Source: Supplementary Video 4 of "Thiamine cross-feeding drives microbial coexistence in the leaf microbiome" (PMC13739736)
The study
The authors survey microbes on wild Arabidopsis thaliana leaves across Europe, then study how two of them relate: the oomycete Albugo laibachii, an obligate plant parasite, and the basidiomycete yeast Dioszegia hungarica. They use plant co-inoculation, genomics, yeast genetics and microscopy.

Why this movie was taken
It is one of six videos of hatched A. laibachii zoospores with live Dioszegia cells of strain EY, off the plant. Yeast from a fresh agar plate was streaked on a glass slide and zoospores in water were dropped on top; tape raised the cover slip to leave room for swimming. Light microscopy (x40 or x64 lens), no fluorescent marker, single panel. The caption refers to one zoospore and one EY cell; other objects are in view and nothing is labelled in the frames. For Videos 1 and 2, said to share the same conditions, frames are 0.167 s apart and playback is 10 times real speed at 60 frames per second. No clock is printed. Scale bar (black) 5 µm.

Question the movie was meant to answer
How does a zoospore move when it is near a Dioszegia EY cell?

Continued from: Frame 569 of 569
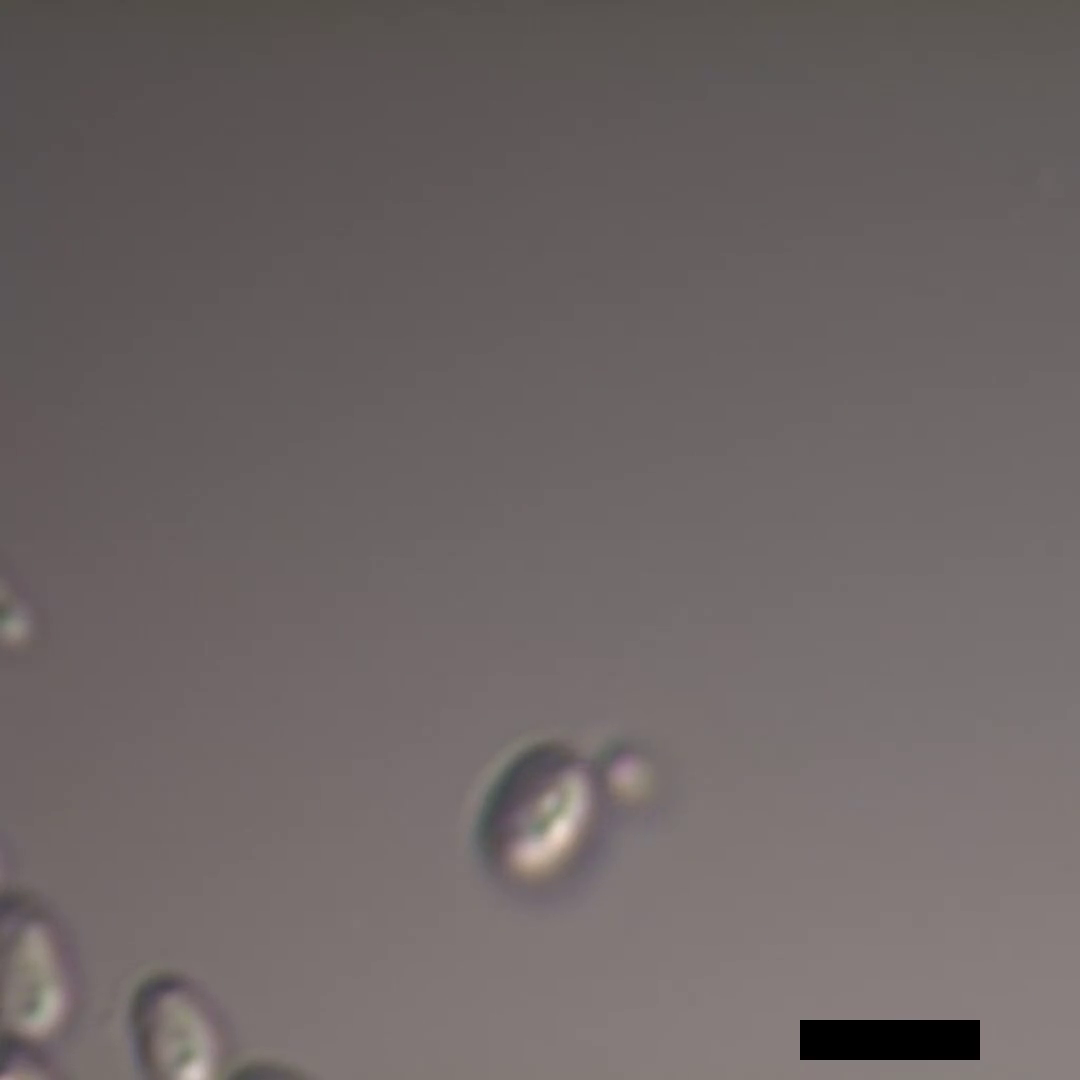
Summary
The system pairs *Albugo* zoospores, which in oomycetes generally swim with two flagella, with a *Dioszegia* yeast that cannot swim. A yeast could alter a zoospore's path through secreted cues, surface adhesion or simple obstruction. Here the probable yeast stays fixed and unchanged, while a round 1.5 µm body, presumed to be the zoospore, wanders around it.

If timing matches Videos 1 and 2, the movie lasts about 95 s. The body first jitters, then approaches with a clear directional bias, to about 2.5 µm by 10 s. It drifts out to roughly 6 µm by 25 s, briefly 7 µm, without touching. It returns to about 1.5 µm by 44 s and makes its first apparent contact at about 51 s. Five more follow, with departures of up to about 2.5 µm; several last 2 to 3 s. From about 89 s it slides along the wall until the end. Most movement fits thermal jostling by water. No flagella, firm anchoring or encystment are visible.

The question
The movie answers the question partly. Near the yeast, the presumed zoospore moves slowly as a random walk, repeatedly touches or overlaps the yeast's outline, slides along it for up to several seconds and, until the last contact, comes away. Frames 1–149 show approach and drift away, 277–475 return and transient contacts, and 536–569 the final stay.

Lasting avoidance is unlikely. Sustained attraction is not shown, because inward moves reversed and the body did not speed up near the yeast; beside the wall its mobility fell by about a third. Whether the yeast affects motility remains unanswered: the body may be a weakened zoospore or may never have been motile, some contacts may be overlap at different heights, and this movie has no yeast-free comparison.

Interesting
1. The body is only about a third of the yeast's length, and much smaller than *Phytophthora* zoospores of about 9 by 5 µm [PMC9068220]. Similar small bodies are the main free objects beside the yeast in the companion movies, so the authors probably do mean it as the zoospore, but it could be a vesicle, bacterium or zoospore fragment. I am fairly confident of the mismatch, less so of its meaning. A membrane dye, DNA stain and flagellar tubulin labelling would identify it.

2. Its path spreads in proportion to time, with successive steps almost uncorrelated, at about 0.2 µm²/s. That is somewhat below the 0.3 expected for a free 1.5 µm sphere, as for a passive particle slowed near glass. The early 6 µm run is longer than typical but not exceptional in a track this long. Passive motion is likely, but it rests on the assumed frame interval: a similar body in Video 3 spreads several times more slowly on the same assumption, so the interval may not be shared, and a much shorter one here would imply activity. Inert beads and killed zoospores filmed at a known rate, plus high-speed flagellar imaging, would test it.

3. After 46 s it stays within about 2.5 µm of the yeast, whereas a passive random walk at the measured rate would typically wander about 6 µm away and stay this close only about once in 80 tries. The shorter steps beside the wall fit drag or weak surface stickiness; confidence is low, because this is one track chosen by the authors. Many tracks beside live yeast, killed yeast and yeast-sized beads would separate secreted cues, wall adhesion and drag.

